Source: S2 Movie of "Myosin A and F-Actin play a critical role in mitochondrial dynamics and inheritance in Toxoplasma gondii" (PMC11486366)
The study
Toxoplasma has a single mitochondrion per cell and divides by building two daughter cells inside a mother. The authors test what the motor protein myosin A (MyoA) and actin do in the shape and inheritance of this mitochondrion, using parasites grown inside human foreskin fibroblasts.

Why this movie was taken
It is the control for live imaging of MyoA knockout parasites. The parasites filmed are the knockout complemented with FLAG-tagged wild-type MyoA. They express HSP60-TdTomato, which labels the mitochondrion (orange here); the grey background is probably transmitted light, though the paper does not say. Single panel, wide-field live imaging at 37°C with a 63x lens, 13 z-planes per time point; no scale bar. Timing is unsure: the caption says one frame every 10 min, but the printed clock runs from 00:00 to 38:00 over 39 frames, about one unit per frame. The text describes imaging single, freshly invaded parasites, but the first frame shows several labelled structures close together, so the exact stage is also unsure.

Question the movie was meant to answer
In parasites with wild-type MyoA, do the shape, position and number of mitochondria change over time, and if so how and when?

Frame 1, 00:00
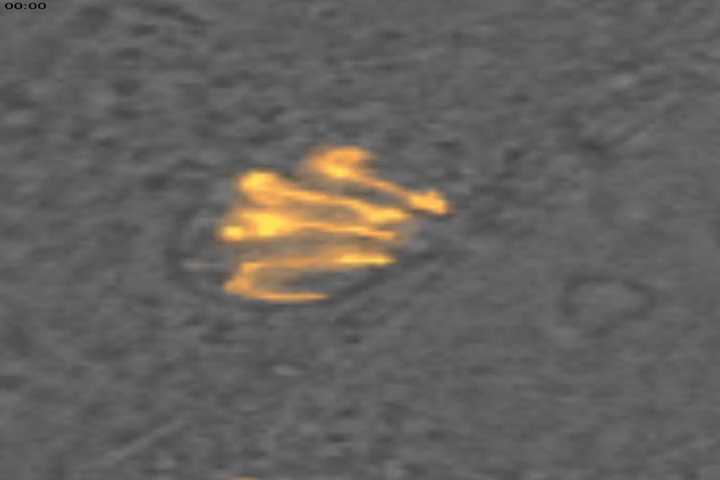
The system is a small group of Toxoplasma tachyzoites in a human fibroblast, probably sharing one parasitophorous vacuole, the compartment in which they replicate. Each parasite carries a single mitochondrion. In other work, the intracellular organelle is typically a lasso running around the cell periphery, held by contacts with the inner membrane complex, the flattened sacs beneath the plasma membrane. In endodyogeny, two daughters form inside the mother, and the mitochondrion branches and enters them late, so each inherits one. MyoA is best known for powering gliding and invasion, working with actin between the plasma membrane and that complex. Here wild-type MyoA has been restored, so the movie sets the baseline for mitochondrial shape, position and inheritance against the knockout.

At this point the group already contains several parasites, so at least one division has probably occurred. HSP60-TdTomato marks roughly parallel, elongated mitochondria inside a faint vacuole-like outline. One forms an open loop, consistent with a lasso along the cell edge; others have thick ends joined by thin strands, which could be lassos seen side-on or branching organelles. Two strands may be the sides of one lasso, so counting strands does not count parasites. Without daughter or apical markers, neither division stage nor cell polarity can be assigned.

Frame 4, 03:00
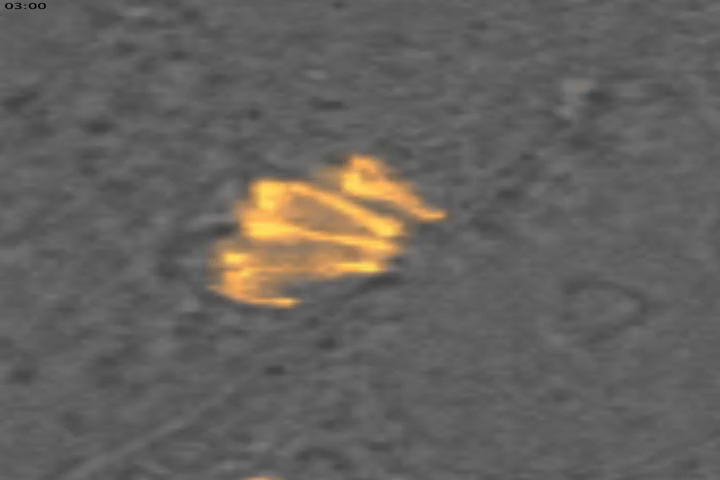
The parasites keep their mitochondria stretched along the cell body while the organelles flex and the cells probably shift or tilt within the vacuole. HSP60-TdTomato now outlines two middle strands diverging from a shared thick end and nearly meeting at the other. This favours two sides of one lasso, although adjoining organelles of two neighbours could look the same. The outermost mitochondrion goes from a thin strand with swollen ends to a double-sided band, then to a small ring with a tail, as a loop turning to a new viewing angle or being remodelled would.

A bright knob starts on the thick end of the middle mitochondrion at 00:00-01:00, stands clear at 02:00, and by 03:00 lies against the lower loop. At 02:00 dim signal, about 40% of the knob's brightness, still spans the gaps to both neighbours, so the knob may never have detached. Its start favours the middle organelle as its owner, but the later position leaves this open. Nothing here shows mitochondria entering daughters or a change in number. Wild-type MyoA parasites therefore tolerate some reshaping without lasting collapse or fragmentation, over either three or thirty minutes; MyoA's contribution cannot be judged from this movie alone.

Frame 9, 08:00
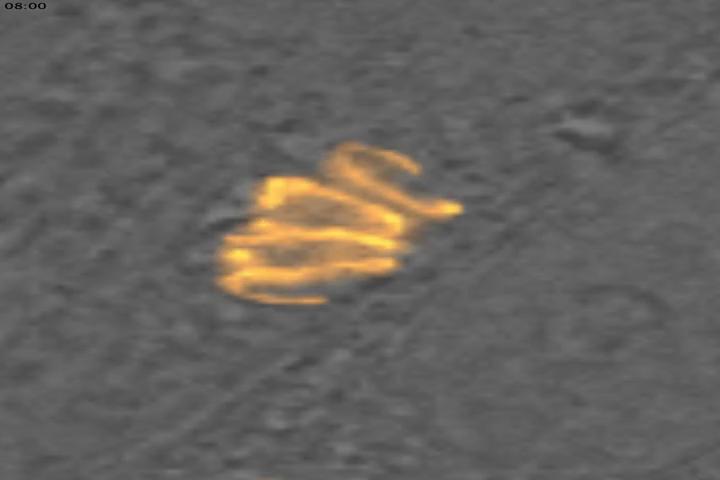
The outermost parasite's mitochondrion changes most, while its neighbours' organelles stay stretched along their cells. HSP60-TdTomato shows it as a compact mass whose tail extends and hooks by 05:00-06:00; at 07:00 the mass opens, and by 08:00 two arms curve from a shared bend like a horseshoe. It probably stayed one organelle throughout, a lasso or open loop seen from changing angles as the parasite rolled or tilted in the vacuole. True remodelling, by bending or release of contacts with the inner membrane complex, could look similar.

The bright knob lies beside the lower loop, then against the thick end of the middle strand at 07:00, and at 08:00 between the two. That middle strand now pairs as convincingly with the strand below as with the one above, so my earlier assignment of the two middle strands to one lasso is weaker.

No lasting fragmentation, daughter entry or change in mitochondrial number is evident, so this looks like movement between divisions, though early budding would be invisible here.

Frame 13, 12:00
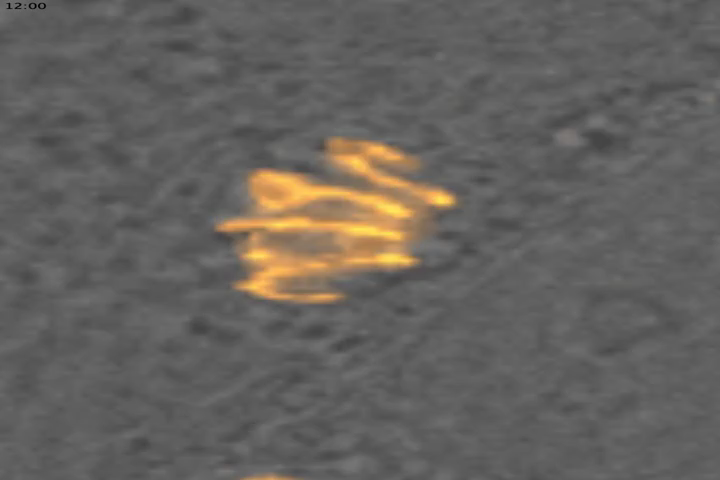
The lower parasite's mitochondrion probably shifts lengthwise, while its middle neighbour pushes out one end. Between 10:00 and 11:00, both ends of the lower HSP60-TdTomato strand move the same way by about a tenth of the strand's length, and the bright knob moves with them; the surrounding host cell barely moves. The middle strand's tip extends the opposite way by a slightly larger amount, but its far end hardly moves, so that organelle lengthens or uncurls into view rather than sliding as a unit. The free tip of the lower hairpin's other arm also stays put at first, so rolling or local bending explains this at least as well as whole parasites sliding past one another.

Moving together suggests that the knob belongs to the lower mitochondrion or is held against it, although it began on the middle one. The middle strand also stands clear of the upper thick end, further weakening my early pairing of those two, though a faint link toward the knob is too blurred to settle its partner.

The upper thick end broadens into a wedge by 10:00 and resembles a small, partly open loop by 12:00, while the outer horseshoe's arms draw closer. Mitochondrial continuity appears preserved, with no convincing fission or daughter entry.

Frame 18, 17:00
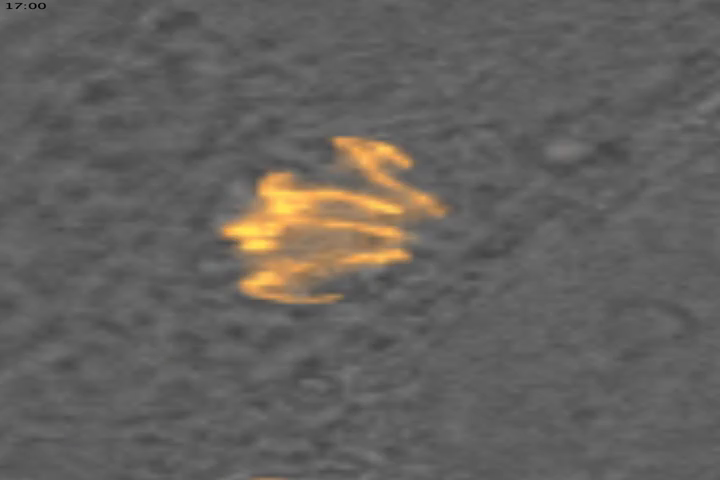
The two middle parasites' mitochondria change mainly at one end, where they gather into compact masses while their long strands stay extended. HSP60-TdTomato resolves the upper thick end as a clear ring at 14:00, which closes into a dense knob by 16:00. A small loop turning edge-on would do this, as would local folding of the organelle. The middle strand's protruding tip hooks toward the bright knob at 13:00, meets it by 15:00, and forms a forked bright end by 17:00, while a gap opens between the knob and the lower loop. This weakens my 12:00 suggestion that the knob belongs to the lower mitochondrion; it may be part of the middle one.

The upper and middle strands appear to join at their opposite ends at 14:00-15:00, then separate again, so their pairing remains unsettled. Thickened, forked ends could precede branching for division, but rolling or overlapping cells are equally plausible. Daughter entry is not evident, and no change in mitochondrial number can be established.

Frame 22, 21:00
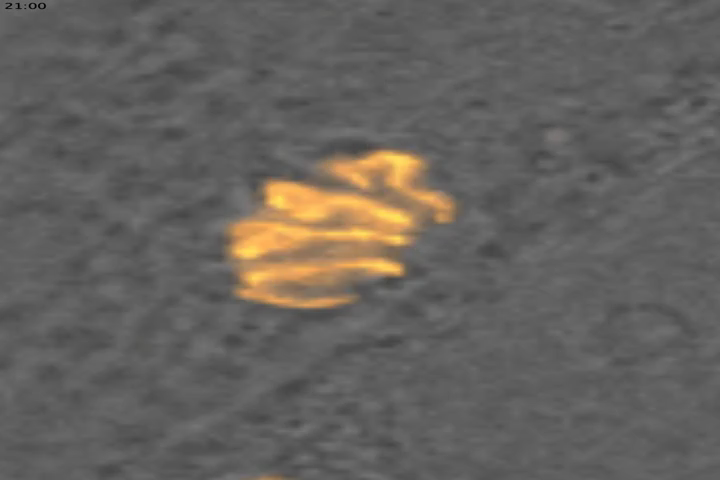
The parasites keep long, continuous mitochondria while the loops and thick ends rearrange, and the organelles' connections become easier to trace. In the lower parasite, HSP60-TdTomato resolves a hairpin by 18:00, with two arms joined at one end, and it persists through 21:00. This fits one open lasso held near the cell edge, although the far side could close out of focus.

The bright knob stays continuous with the middle strand and clear of the hairpin at 18:00-19:00, strengthening its assignment to the middle mitochondrion. It compacts, then fans into a wedge by 21:00. The upper mitochondrion's thick end separates from the middle one by 19:00 and also broadens, suggesting distinct organelles, though their opposite ends remain too close to rule out a link. The outer mitochondrion again spreads into a bent, forked form with a tail.

The marker brightens by nearly a fifth across the whole group between 19:00 and 20:00 and the image softens, so some of this shared broadening is probably a change of focus or detection. That weakens early, synchronous branching for division as its cause; rolling loops could explain the remainder. Neither daughter entry nor a change in number is visible.

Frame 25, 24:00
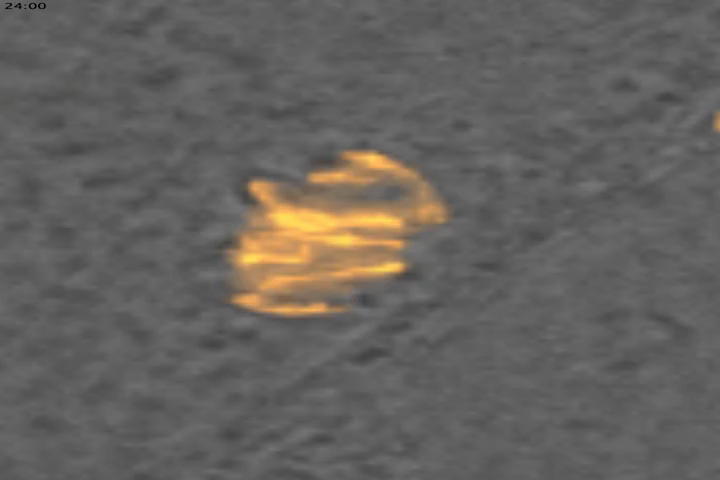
The parasites' mitochondria open into more elaborate loops and arms, perhaps the first branching before division, although cells rolling in the vacuole could still produce this. In other work, the organelle branches at several points as daughter scaffolds begin to form (PMC8406264). In the middle parasite, HSP60-TdTomato resolves the wedge as two near-parallel arms linked by a crosspiece at 22:00. This small loop with a tail persists through 24:00, so the wedge was probably a loop seen obliquely or a branching end, not a solid mass.

The upper mitochondrion appears as a rounded mass at 22:00, flattens by 23:00 and shows a short prong at 24:00. All the organelles look brightest and blurred at 22:00, so that solid mass may be partly defocus. The prong could be a new branch, or the rim of a loop coming into view. The outer mitochondrion unfolds quickly from a bent fork into an arch by 22:00, then a broad open curve with a split end.

The lower hairpin's arms look separated at their bend at 24:00, weakening my claim of stable continuity, but dim signal remains there and one frame cannot establish fission. Without a daughter marker, neither budding nor a change in mitochondrial number can be established.

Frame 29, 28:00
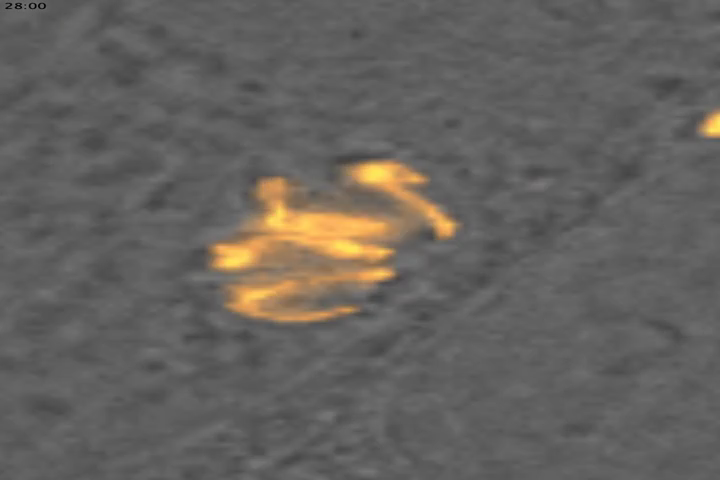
The parasites' mitochondria gather material into compact ends while keeping thin connecting strands, so this is still reshaping without clear division. The lower parasite's HSP60-TdTomato hairpin rejoins at its bend by 25:00-26:00 and stays a clean V through 28:00; the separation I noted at 24:00 was therefore probably an out-of-focus or dim bend, not fission.

The middle mitochondrion's small loop slants and narrows at 25:00, then closes into a dense knob tethered by a thin neck, as a loop turning edge-on or folding would. The upper organelle's prong has lasted since 24:00 and now forms a stalk with a swollen tip. That persistence makes a real protrusion likelier than a passing view of a rim, although a tilted loop could still explain it. The outer mitochondrion's short arm draws into a mass that seems detached from its forked tail at 27:00 but is joined again at 28:00.

A branch before budding remains possible, but no daughter entry or lasting change in number is evident.

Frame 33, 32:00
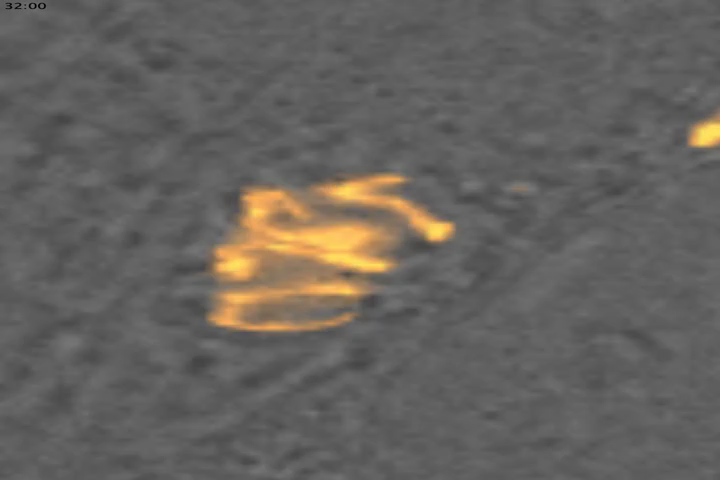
The parasites' mitochondria open back into loops and hairpins, supporting one flexible, looped organelle per cell rather than progressive branching for division. In the lower parasite, the HSP60-TdTomato V thickens at its bend by 30:00, then spreads by 31:00 into a broad U whose arms nearly meet at the far end. This is the clearest lasso-like outline so far, probably lying flat enough for most of its circuit to show; the remaining gap could be real or out of focus.

The upper mitochondrion's stalk bends into a hook by 30:00 and an arch around a small opening by 31:00-32:00. This weakens my 28:00 preference for a real protrusion: a tilted loop turning into view now fits better, although a branch could have curled. Its long body also widens into a slab at 29:00-31:00; because the whole group brightens and blurs at 29:00-30:00, focus may account for part of that and of the lower bend's thickening.

The outer mitochondrion's compact mass resolves into two arms joined at one end, so its material was probably folded or seen edge-on. The middle organelle's knob forks briefly at 31:00 and stays tethered. Neither daughter entry nor a change in number is evident.

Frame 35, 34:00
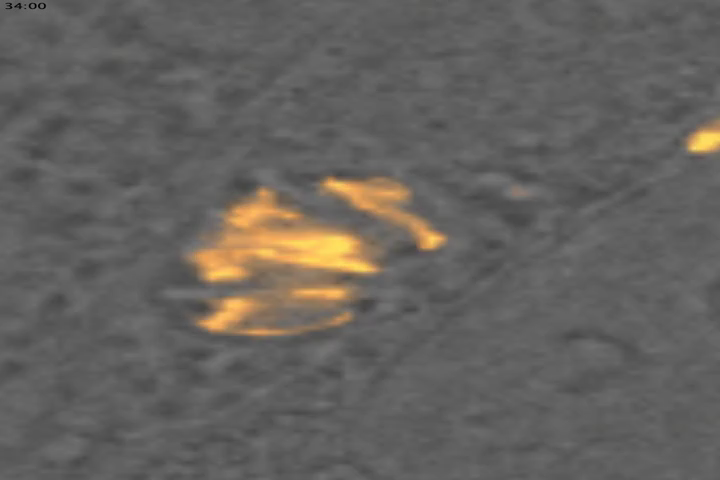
The parasites keep their mitochondria as extended, looped organelles while the loops tilt or fold again, so the open outlines seen at 32:00 are one phase of continuing reshaping. The lower parasite's HSP60-TdTomato U thickens at its bend by 33:00. By 34:00 the bend slants outward, and one arm fades near it, leaving a bright segment that looks isolated. A similar break at 24:00 rejoined, so a thinned or out-of-focus stretch is likelier than fission.

The upper mitochondrion's arch is still open at 33:00 but folds into a peaked mass by 34:00, which again favours a tilting loop over a stable branch. The middle organelle's knob spreads into a short fork, as it did before. In the outer parasite, the hairpin's short arm broadens and the space between the arms fills in, while a clear gap opens toward the upper organelle, supporting two separate mitochondria in neighbouring cells. Neither daughter entry nor a change in number is evident.

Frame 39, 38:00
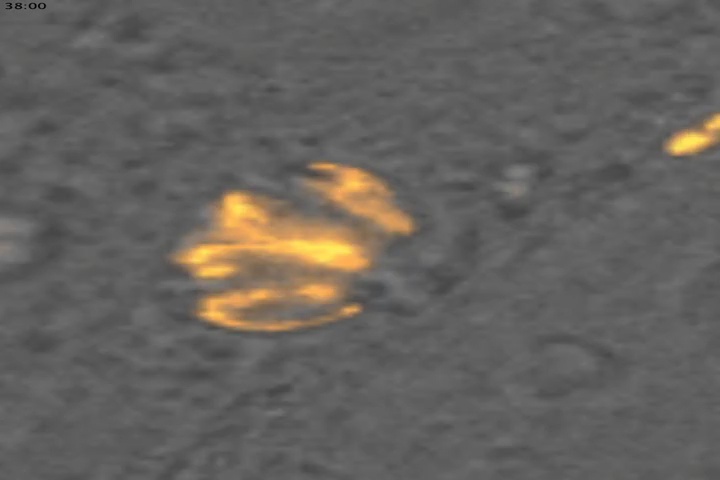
The parasites end the movie as they began, with long, looped mitochondria that keep changing shape without evident division. In the lower parasite, HSP60-TdTomato again links the segment that looked isolated at 34:00 to its arm by 35:00. The organelle then stays a broad, open loop, though the same arm dims midway again at 38:00, so that break was probably a thin or out-of-focus stretch rather than fission.

The outer mitochondrion opens into an oval loop around a small gap at 36:00, narrows into a striped band at 37:00 and ends as a wedge with a split tip, as a lasso tilting with its cell would. The upper organelle curls into a small hook at 36:00, then compacts. The middle one's end resolves into two prongs, as before.

The elapsed time stays unsettled: the sister control is captioned one frame every 2 min yet prints this same clock, so the clock may simply count frames. A tachyzoite cycle is taken as about 7 hours in other work (PMC12345243). Total mitochondrial signal ends within about 10% of its start and no daughter entry or lasting change in number is evident, which fits a recording well short of one cycle better than over six hours, without proving it. This control shows that with wild-type MyoA, mitochondria are flexible yet stay extended; MyoA's role needs the knockout comparison.

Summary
A small group of Toxoplasma tachyzoites, probably in one vacuole inside a fibroblast, each maintains a long, looped mitochondrion whose outline keeps changing. In other work, contacts with the inner membrane complex hold this organelle as a lasso near the cell edge. HSP60-TdTomato resolves about four probable organelles, though the pairing of some strands stays uncertain. The lower parasite's hairpin is clearest at 18:00-28:00 and spreads into a nearly closed loop at 31:00-38:00. Its neighbours' mitochondria repeatedly pass between loops, wedges and compact knobs, and the outer one changes most. Apparent breaks in the lower organelle at 24:00 and 34:00 never fall to background and are bridged soon afterwards, so lasting fission is unlikely. Between 10:00 and 11:00 the lower strand shifts by about a tenth of its length, and most of that shift is reversed by 14:00; the middle mitochondrion extends one end the other way while its far end stays put.

Much of the change could come from cells rolling or tilting, with some true bending of the organelle. The group also brightens and blurs at 20:00-22:00 and 29:00-30:00, so some broad, solid shapes then are probably partly defocus. My suggestion of early branching at 24:00-28:00 weakened when the upper prong curled into an arch by 32:00. No daughter entry is evident.

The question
The movie answers partly. Shape clearly changes in outline throughout: compare 00:00, 12:00, 21:00, 32:00 and 38:00, with the lower loop opening most clearly at 31:00-32:00. How much of this is mitochondrial remodelling rather than cell rotation cannot be separated; other live imaging met the same problem because intracellular parasites kept moving in depth (PMC5311943). Position within the group changes modestly, and the organelles stay extended. The group's late displacement is mostly field drift, since the host texture and a neighbouring labelled structure move the same way by similar amounts. Number shows no convincing change, but overlap prevents a secure count. Inheritance is not tested because no division is seen. Uncertain timing leaves rates unknown: the sister control, captioned every 2 min, prints the same clock. MyoA's role requires the knockout comparison.

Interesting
Knobs, wedges and small loops recur at the same end of the upper and middle mitochondria, while their opposite ends converge. The parasites may be aligned, with one pole's mitochondrial attachments looser; in other work, parasites in a vacuole stay joined at their basal poles (PMC6372287), which could place the converging ends basally. Confidence is low to moderate; apical and basal markers with fast three-dimensional imaging would test it.

Neighbouring mitochondria reshape out of step: the outer one turns over quickly while the lower one opens slowly. This could reflect individual cell rolling or different contact with the inner membrane complex. In other work, such contacts lasted 10-30 minutes while short extensions lasted under 30 seconds (PMC5311943), so frames minutes apart would miss the fastest changes. I am fairly confident of the asynchrony but not its cause; co-imaging an inner membrane complex marker and measuring organelle shape in each cell's own frame would distinguish them.

The lower organelle's transient gaps at 24:00 and 34:00 probably mark thin or out-of-focus bridges. Brief fission and refusion is the less likely reading, because a review reports no spontaneous mitochondrial fission or fusion in these parasites outside division (PMC8406264). I favour intact bridges with moderate confidence. Photoactivating a matrix marker on one side during a gap would show whether it spreads across; an outer-membrane marker would help.

